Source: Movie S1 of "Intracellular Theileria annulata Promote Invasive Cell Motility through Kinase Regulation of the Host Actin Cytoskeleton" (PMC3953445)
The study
Theileria annulata is a parasite that lives inside cattle macrophages and transforms them. The authors use infected macrophage lines in culture to test what the cytokine TNFα and the host kinase MAP4K4 do in cell movement, invasion and the actin cytoskeleton.

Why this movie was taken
It is part of the tests of MAP4K4 function. TaC12 cells (a T. annulata-infected macrophage line) were nucleofected with EGFP-NIKwt, the wild-type kinase fused to EGFP (NIK is the mouse name for MAP4K4), and filmed 30 h later. This is the DIC (transmitted light) view, a single grey panel with no fluorescence, so it does not show which cells carry the fusion protein. Other movies show fluorescence and a kinase-dead version (D152N). The caption gives 1 h at 1 min intervals, played at 900×; the printed clock runs from 11 to 3510 s. The file has about 88 distinct frames, so the exact interval is unsure. Scale bar 20 µm.

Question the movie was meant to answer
How do infected cells behave, in shape and movement, over about an hour after being given extra wild-type MAP4K4?

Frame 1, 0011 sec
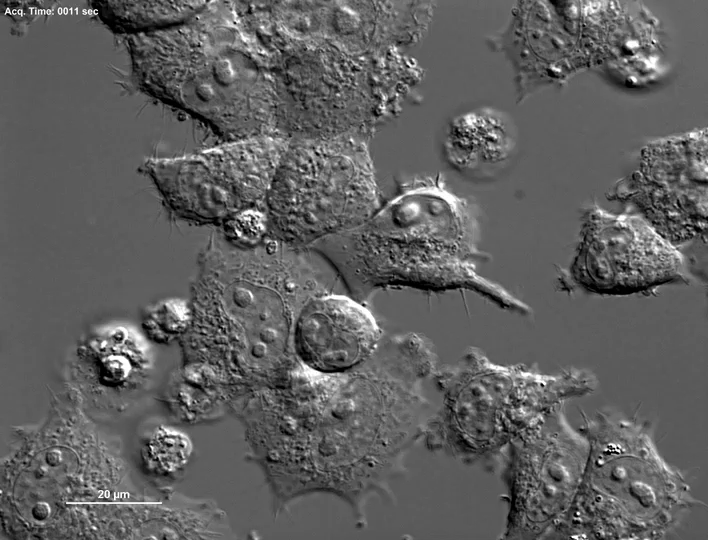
These cells are cattle macrophages that *Theileria annulata* has transformed. In other work, the schizont lies free in the host cytoplasm, keeps survival and growth signalling switched on, and divides along with its host; the infected cells also become motile and invasive. Movement depends on actin polymerisation pushing the edge outward, adhesions gripping the substrate, and myosin pulling in the rear. In carcinoma cells MAP4K4 promotes focal adhesion disassembly through moesin and tunes protrusion and retraction (PMC10300198), so extra wild-type kinase could shift how edges protrude, grip and retract.

At the start, most cells are attached and spread, many packed into islands, with large nuclei, prominent nucleoli and granular, organelle-rich cytoplasm; the schizont cannot be picked out with confidence. Fine spikes along many margins are filopodia or retraction fibres, and concave edges between anchored points suggest cortical tension. One cell at the island's edge is polarised, with a thick process reaching into open space; a single frame cannot say whether it is a leading protrusion or a trailing tail. The companion fluorescence recording of this field (Movie S2) shows bright EGFP-NIKwt in this cell alone; its neighbours are near background and serve as a built-in comparison. A smooth rounded cell beside it is weakly attached or perhaps near division, while the small, coarse, granular round bodies are probably dying cells, plausibly nucleofection casualties.

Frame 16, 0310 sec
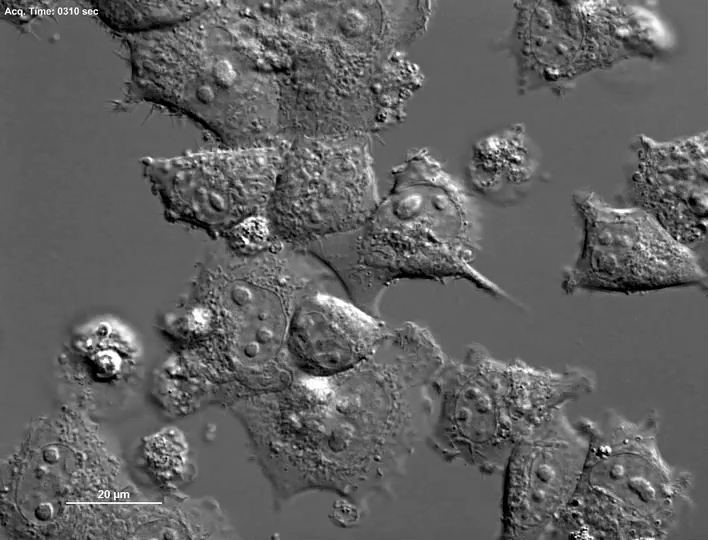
The cells are remodelling their edges within minutes while their bodies barely move, which suggests that local protrusion and retraction are not yet coupled into net migration. The polarised cell's thick process thins to a fine strand while its tip stays nearly in place, and the opposite margin pushes out a ruffled protrusion. This favours a tail still held by adhesion, with actin assembly at the other side, although its nucleus has advanced only about 1–2 µm.

The smooth rounded cell draws out a point toward its neighbour. Its nucleus and nucleoli remain visible, so it is more likely spreading than entering mitosis, as I had allowed. The separate cell near the neighbouring pair extends a corner and becomes concave between its anchored points, consistent with actomyosin tension. The large lower cell loses many marginal spikes, probably as retraction fibres release. Ruffling and edge retraction therefore occur both in the EGFP-NIKwt cell and in neighbours without visible fusion protein, so edge activity by itself cannot be credited to extra MAP4K4.

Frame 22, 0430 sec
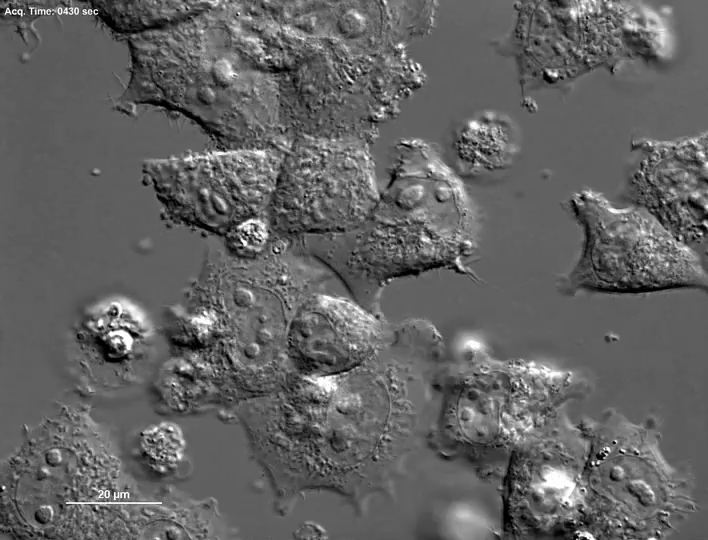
The polarised cell is now coupling rear retraction to forward movement. Its trailing process shortens to a stub with fine fibres, while its nucleus shifts roughly 2 µm toward the ruffled front; neighbouring nuclei hardly move. This strengthens the tail interpretation: probably myosin tension pulls the rear in as adhesions yield, leaving membrane strands still attached, while actin assembly maintains the front.

Elsewhere, the large lower cell keeps the concave arc it has had at its lower margin from the start, between two pointed attachments, and its side margin now becomes scalloped too; both are consistent with contraction between persistent adhesions. The separate cell's upper corner stays ruffled as the edge beside it sinks inward. The smooth rounded cell loses its point and becomes coarser, so my spreading interpretation is weaker; it may be probing reversibly.

Coarse round bodies shift without spreading, as expected if loosely attached. Blurred bright patches around the lower-right cells lie out of focus, perhaps floating bodies or raised membrane, so I would not call them blebbing.

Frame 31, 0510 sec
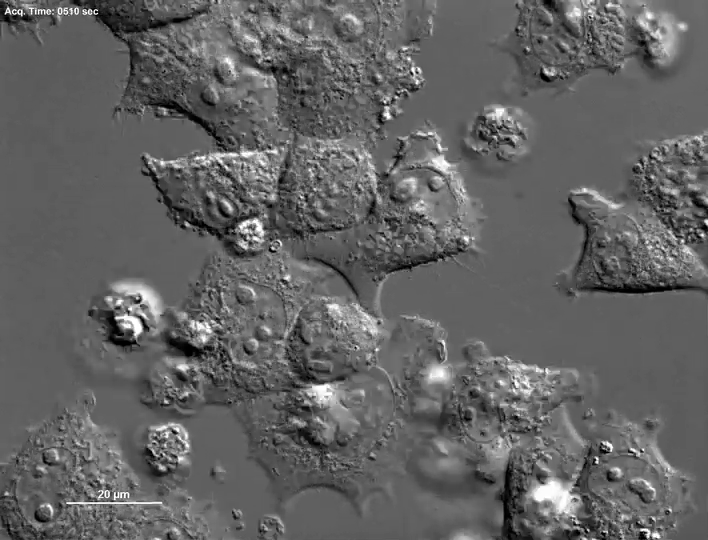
The polarised cell keeps advancing by renewing its front while the rear lets go. Its ruffled tip extends a few micrometres into a thinner, peaked lamella, the nucleus follows by about 2 µm, and the rear strands thin until barely visible. This fits actin-driven protrusion with final release of retraction fibres. A second foot still ties it to the island below and holds that side of the rear.

The lamella beside the smooth rounded cell, probably part of the large lower cell, broadens and folds at its edge; it now reaches about 4 µm beyond its position at the start, and the large cell's nucleus shifts 1–2 µm toward it. That cell's opposite margin keeps its long arc between the same pointed attachments, so one end protrudes while the other stays anchored. The separate cell's upper corner grows into a folded flap, again with little body movement.

One blurred bright body moves several micrometres independently of the cells, favouring a loose, floating body; the patch over the lower-right cell stays put and may be raised cytoplasm.

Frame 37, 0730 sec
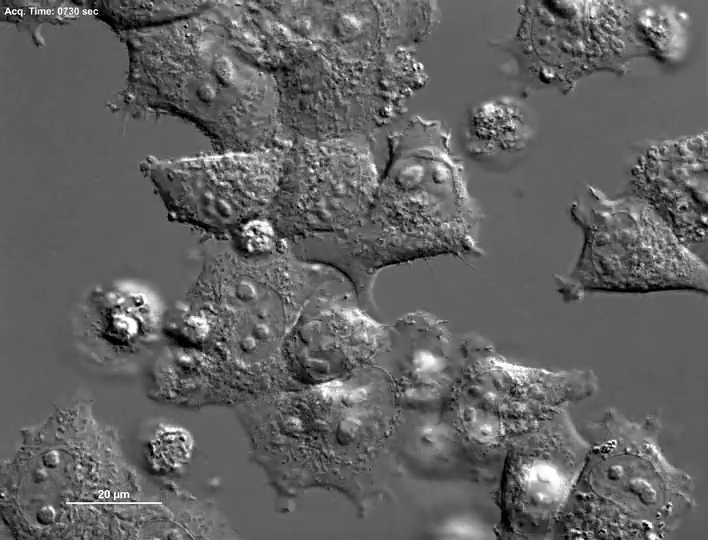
The polarised cell is still coupling actin-driven protrusion to nuclear movement, but its rear has not followed. Its front broadens into a spiked, ruffled lamella reaching about 2 µm further, and the nucleus moves nearly 3 µm. The opposite margin and the foot on the island hold nearly in place, so the cell lengthens. Adhesion there probably holds the rear back, but it does not stop the nucleus.

The separate cell redistributes its protrusions without moving. Its folded flap collapses into thin spikes around a notch, while its lower corner puts out a small ruffle, as if competing edges prevent stable polarity. The smooth rounded cell draws out a point again toward the neighbouring lamella, whose side fold has disappeared. Regaining the lost point supports reversible probing.

At the island's left edge, one round body now looks like flat granular cytoplasm continuous with its neighbour, so it was probably a cell lobe rather than a dying cell. The bright patch hiding the large lower cell's nucleoli clears, perhaps by flattening or a focus change.

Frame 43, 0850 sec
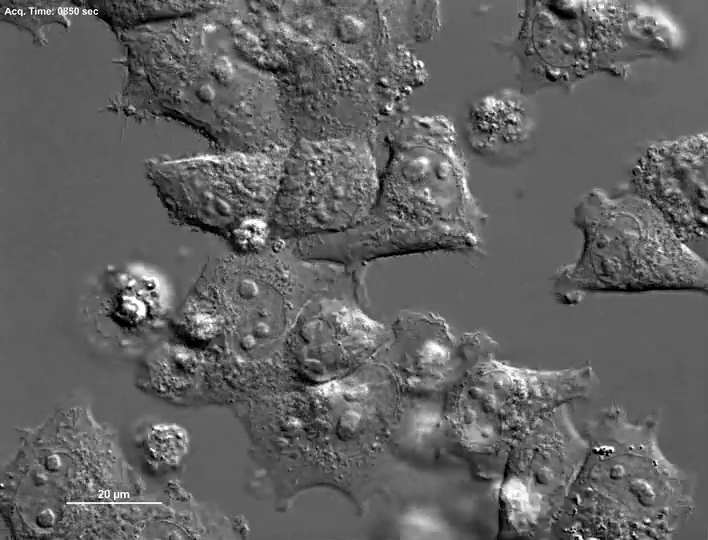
The polarised cell's rear is now starting to yield, while its front switches from extending to ruffling. The spiked lamella folds back into a blunt, creased edge with no clear gain in reach, as expected when actin assembly continues but new membrane fails to anchor and lifts. Its nucleus still moves about 2 µm forward. Behind it, the foot on the island thins toward a strand and the deep arc beside it straightens. This suggests that adhesion at the foot was holding this part of the rear, with tension now probably peeling it away, although the foot's tip still holds.

The separate cell fills the notch between its spikes with a rounded ruffle while its lower corner also curls up, so competing protrusions persist without travel. The lobe at the island's left edge spreads about 2 µm outward, supporting its identity as living cytoplasm.

The bright patch on the lower-right cell, which I called stationary, moves aside and exposes a nucleolus; thick cytoplasm may be shifting, or an overlying body sliding off.

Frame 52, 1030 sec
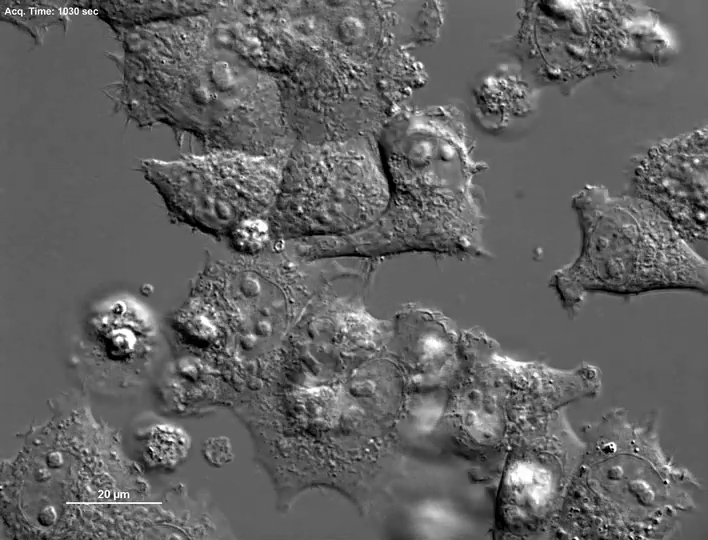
The polarised cell is now moving its nucleus faster than its rear. The nucleus advances roughly 3 µm toward the front and the body behind it narrows into a waist, while the front gains less and the lower process and its far corner hold. The foot on the island shrinks to a short strand and the arc beside it almost disappears, so tension probably peeled that adhesion away. The nucleus has kept close to 1 µm/min since 430 s, so the attached remainder of the rear stretches the cell without slowing its nucleus. The neighbouring cell bulges into the space left by the waist, filling it at once.

The smooth rounded cell loses its domed outline and its point in the last minute, probably by flattening onto its neighbours, although a focus shift could contribute.

The separate cell's ruffles collapse into narrow corners and the edge between them sinks inward, favouring contraction over protrusion. The left lobe pulls back about 3–4 µm early on, so its earlier spreading was reversible.

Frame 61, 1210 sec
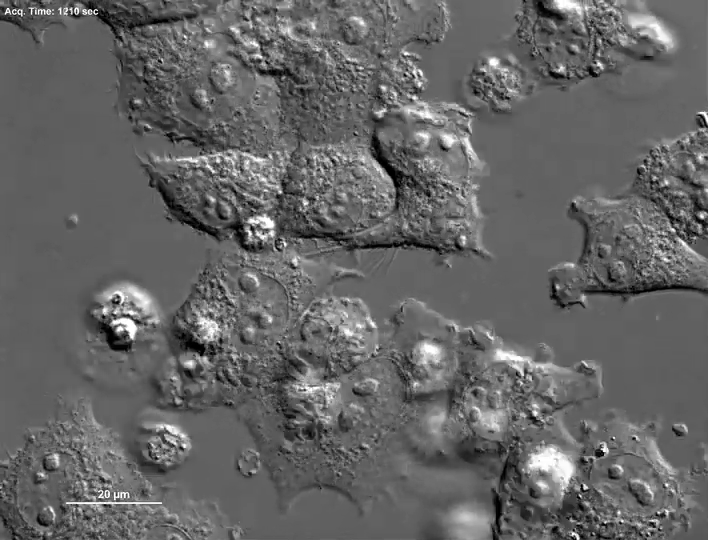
The polarised cell's rear finally lets go along one side. The lower process holds at first, then within about a minute shortens by roughly 10 µm, leaving fine strands where it had been anchored. The strand to the island below disappears too. A hold followed by a quick release fits tension, probably from myosin, overcoming the last adhesions of that process. The nucleus moves about 2 µm forward over the three minutes, no faster than while the process was held, so this attachment set the cell's length more than its nuclear speed. The front gains little and becomes blunt and square, and the far rear corner still holds. The cell therefore becomes more compact rather than travelling far.

The smooth rounded cell regains a crisp, domed outline, so I was wrong to read its flattening as probably settled; it was transient, or partly a focus effect. The separate cell now favours its lower corner, which fills into a rounded ruffle while the upper one narrows, yet its nucleus barely moves.

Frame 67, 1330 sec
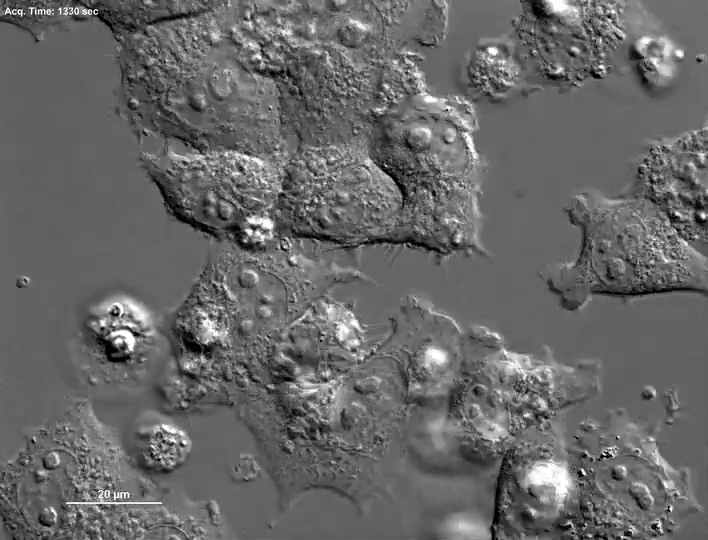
The smooth rounded cell is breaking its contact with the neighbouring lamella. Within the first minute its facing side pulls back several micrometres, leaving taut strands across the gap that persist in part at the end. These are probably retraction fibres held by surviving adhesions as cortical tension draws the body in. Its dome then gives way to a coarse, folded surface. Losing the dome again while withdrawing weakens my view that flattening meant spreading; contraction and wrinkling of its cortex fit better, though focus may add to it.

The polarised cell gains little ground after its rear release: the ruffled front rounds up and reaches about 2 µm further, but the nucleus hardly moves and the far rear corner still holds. The neighbour bulges slightly deeper into its waist.

The separate cell's lower corner first narrows to a spiky stub, then spreads into a smooth, thin lobe, as if actin assembly had restarted there. Its body stays put, so protrusion alone still does not move it.

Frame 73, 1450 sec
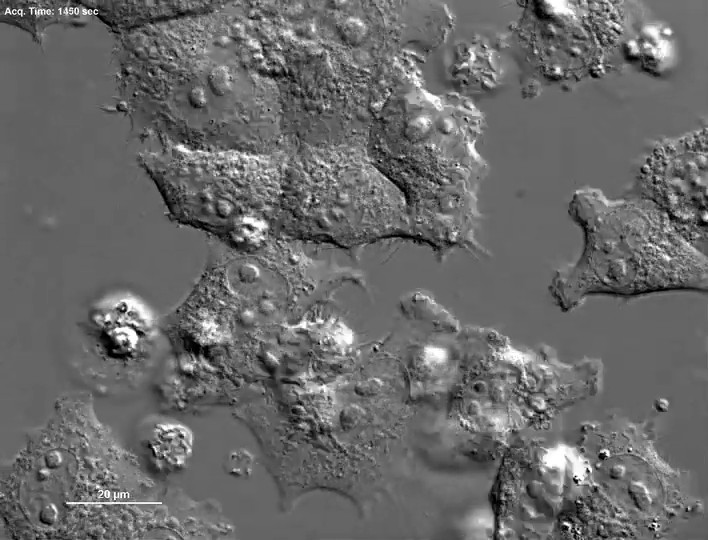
The lamella beside the smooth rounded cell switches from spreading to ruffling. Its broad, thin margin folds up and thickens into a rounded flap without clear forward gain, as expected if actin keeps assembling while new adhesions fail to hold the edge down. Most strands bridging to the rounded cell disappear, supporting my view that they were retraction fibres; that cell stays coarse and folded, its nucleus now hidden.

The separate cell reverses its bias: the thin lower lobe collapses to a spiky stub while the upper corner fills into a ruffle. The restart I inferred there was short-lived, and the nucleus still barely moves, so competing edges probably keep cancelling each other.

The polarised cell's nucleus resumes its advance, by about 2 µm, while the outer margin roughens into spikes and the far rear corner holds. The neighbour's convex bulge straightens along their contact, perhaps as tension across the boundary rebalances. At the island's left edge, two cells largely close the small gap between them.

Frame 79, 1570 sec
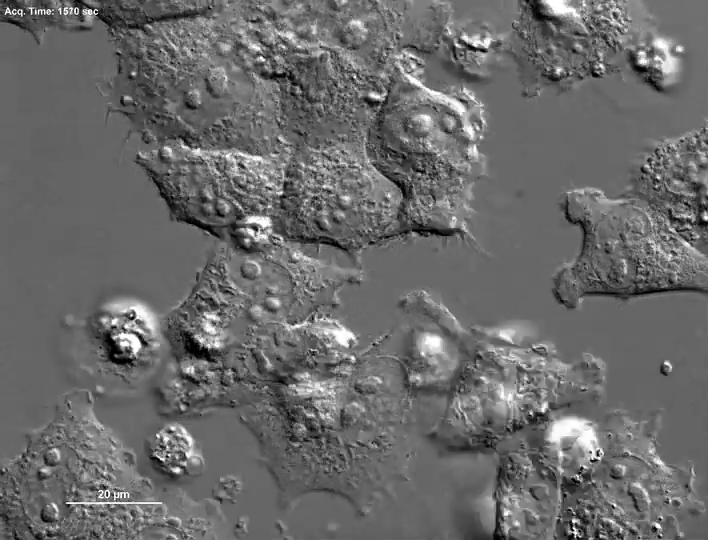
The polarised cell pulls its sides in around the nucleus rather than travelling. Within the first minute the margin above its nucleus tightens into a smooth raised arc, then the waist narrows while the nucleus advances only about 1 µm and the far rear corner stays anchored. This fits cortical contraction, probably myosin-driven, against a rear adhesion that still holds. The neighbour bulges into the narrowed waist again, so the straightening I described was temporary.

Nucleoli briefly show again through the smooth rounded cell's coarse surface, still arguing against mitosis. The large lower cell's lamella narrows its flap into a ridge that reaches away from the rounded cell, toward the granular cell on its other side. In the second minute the granular cell's surface creases and its lower edge becomes a broader, clearer margin, suggesting cortical rearrangement, though focus may contribute.

The separate cell refills its lower corner with a rounded ruffle while the upper one persists; both ends are active and its body stays put.

The bright patch at lower right shifts about 5 µm and rounds up, favouring an overlying body over cytoplasm.

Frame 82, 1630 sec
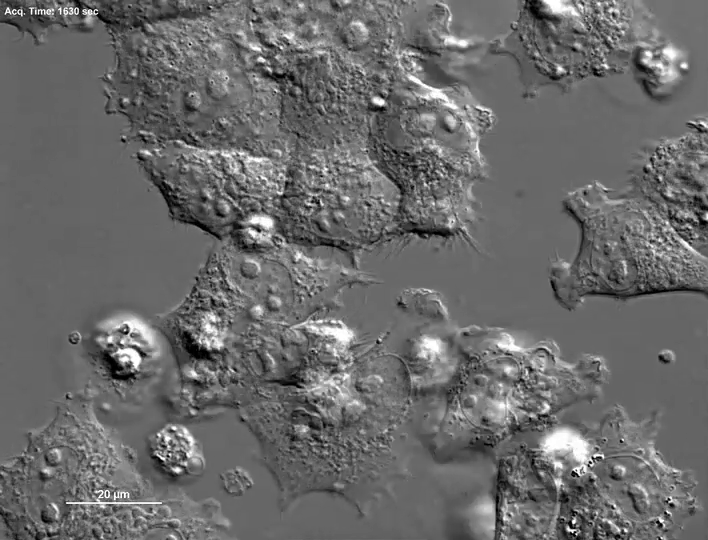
The large lower cell's lamella withdraws the ridge it had been extending toward the granular cell. Within this minute the ridge gathers into a short, folded flap and no longer clearly reaches it, so the approach was transient. This fits actin-rich membrane folding back when contact or adhesion fails to hold it.

The granular cell now shows a complete oval nuclear envelope with several nucleoli, and its upper and far margins curl into ruffles, so it is an interphase cell with active edges. Other nuclear outlines sharpen too, so the focal plane has probably dropped; cortical readings of the smooth rounded cell's dome and creases deserve less weight. That cell stays coarse and folded.

The polarised cell pushes a small ruffle about 2 µm outward, but its nucleus barely moves and fibres still mark the far rear corner, which remains attached. The separate cell's lower corner becomes a broader, spiked lobe as its upper corner sharpens, again without body movement.

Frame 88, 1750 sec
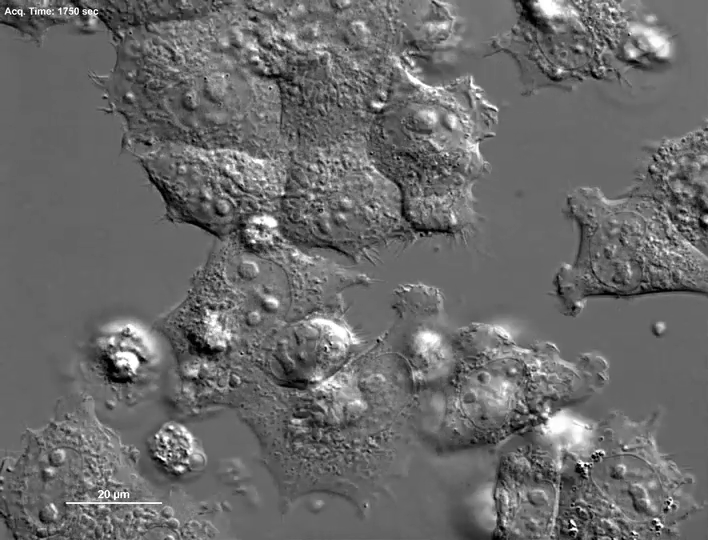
The smooth rounded cell, lodged against the upper margin of the large lower cell, rounds up again quickly. Within the first minute its folded surface gathers into a smooth, domed cortex, and the dome then persists, with fine strands still reaching outward. This fits cortical contraction, probably by myosin, pulling the body in while retraction fibres stay attached. Nucleolus-like bodies show through it and there is no chromosome plate, so reversible contraction is likelier than mitotic rounding.

The lamella of the large lower cell spreads again, from a folded flap into a squarer, spiky fan about 1–2 µm further out, so its withdrawal was temporary.

The polarised cell pushes a peaked ruffle 2–3 µm outward, but its nucleus stays put. Its rear fibres shorten while the rear edge holds, suggesting incomplete release. The separate cell's lower lobe narrows into a knobbly stub as its upper corner broadens, again without travel.

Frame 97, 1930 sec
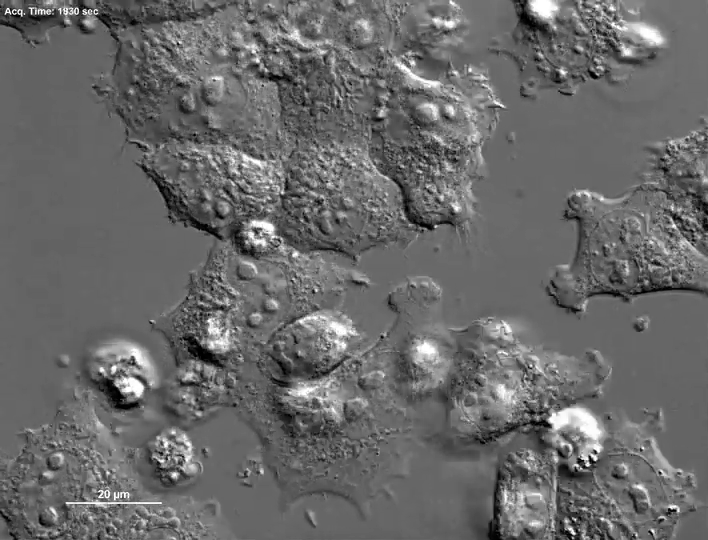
The cell lodged against the large lower cell relaxes from its rounded state, elongating without dividing. Its dome holds for about a minute, then draws out into a lens shape aimed toward the lamella's neck, while most of its fine outward strands vanish. This supports reversible cortical contraction over mitotic rounding, and nucleolus-like bodies stay visible inside it. The large lower cell's margin now runs unbroken along the lodged cell and into the lamella's neck, which makes the lamella very probably its own; the fan swells and gains only about 1 µm.

The polarised cell draws in its rear: the broad base narrows by several micrometres, leaving fine fibres, and the nucleus moves about 1 µm toward the front. The neighbour extends into the vacated space, so release on one side seems to permit spreading on the other.

The separate cell's lower corner broadens, collapses to a stub and spreads again within three minutes, suggesting repeated protrusion without lasting adhesion; its body stays put.

The bright patch at lower right resolves into a rounded, granular body, strengthening the case for an overlying body, perhaps a dying cell.

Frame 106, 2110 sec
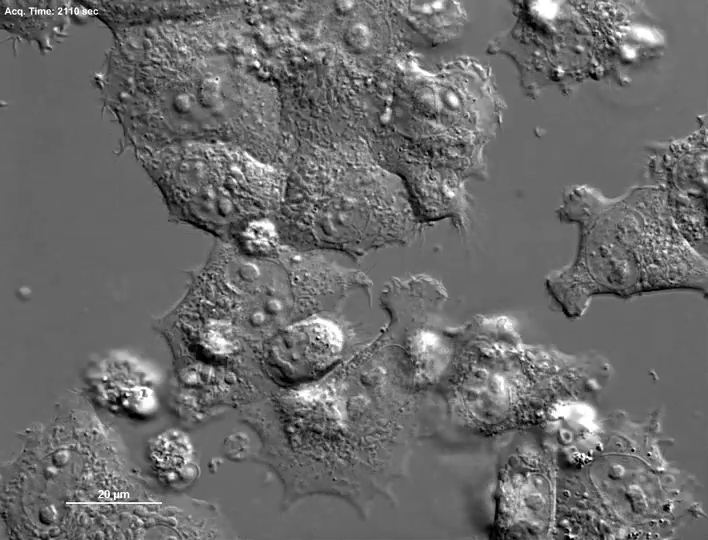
The polarised cell resumes coupled advance: its nucleus moves about 2 µm toward the front, while the front margin bulges about 2 µm further into a spiky lamella. The rear tapers and leaves a brush of fine fibres, so tension, probably from myosin, keeps peeling adhesions there. Its tip remains anchored, yet the nucleus and front still gain ground ahead of it.

The cell lodged against the large lower cell gathers back into a compact oval. Its pointed side withdraws and fine strands are left spanning the gap, consistent with retraction fibres. Elongation was therefore another temporary phase of its shape cycling, and it still has not divided. The nearby lamella widens and folds into a ragged fan, while the cell above extends a thin hook toward it.

The separate cell's upper corner swells into a ruffle as the lower one compacts into a stub, again without travel. Many nuclear envelopes sharpen together, probably from a focus shift.

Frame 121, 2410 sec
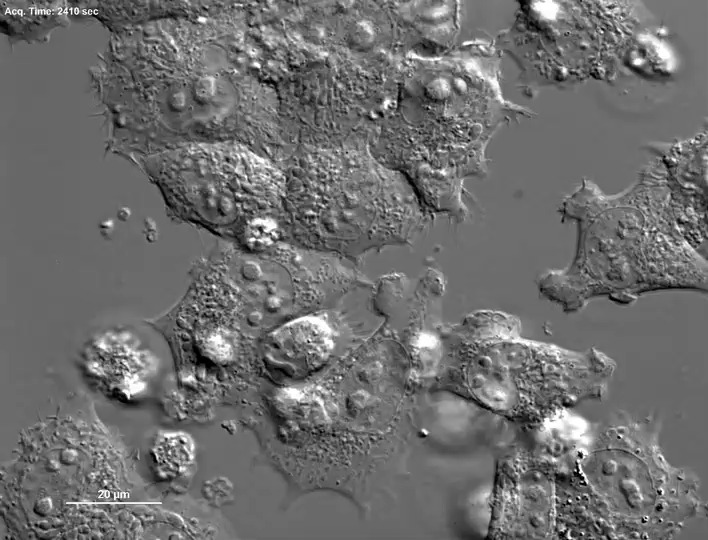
The polarised cell keeps advancing as its rear yields. Its nucleus moves about 3 µm toward the front, and a corner extends until it almost reaches another cell ahead, while a spiky process forms on its outer side. The blunt rear tapers to a point as its inner corner lets go, and the neighbour again fills the vacated space. This fits protrusion combined with stepwise adhesion release, though one rear point still holds.

The large lower cell's lamella keeps its fan for about three minutes, then divides within two into a rounded flap and a narrow knob. Its middle has probably lost adhesion while both sides stayed anchored. The hook above it shortens to a point. The lodged cell stays compact and deeply creased, without dividing.

The granular cell to the right of the large lower cell moves its nucleus about 3 µm toward its ruffled upper margin and gathers its loose ruffle into a rounded flap above a concave lower margin, suggesting tension drawing that margin in, though sharper focus contributes. The separate cell enlarges its lower ruffle again without travelling.

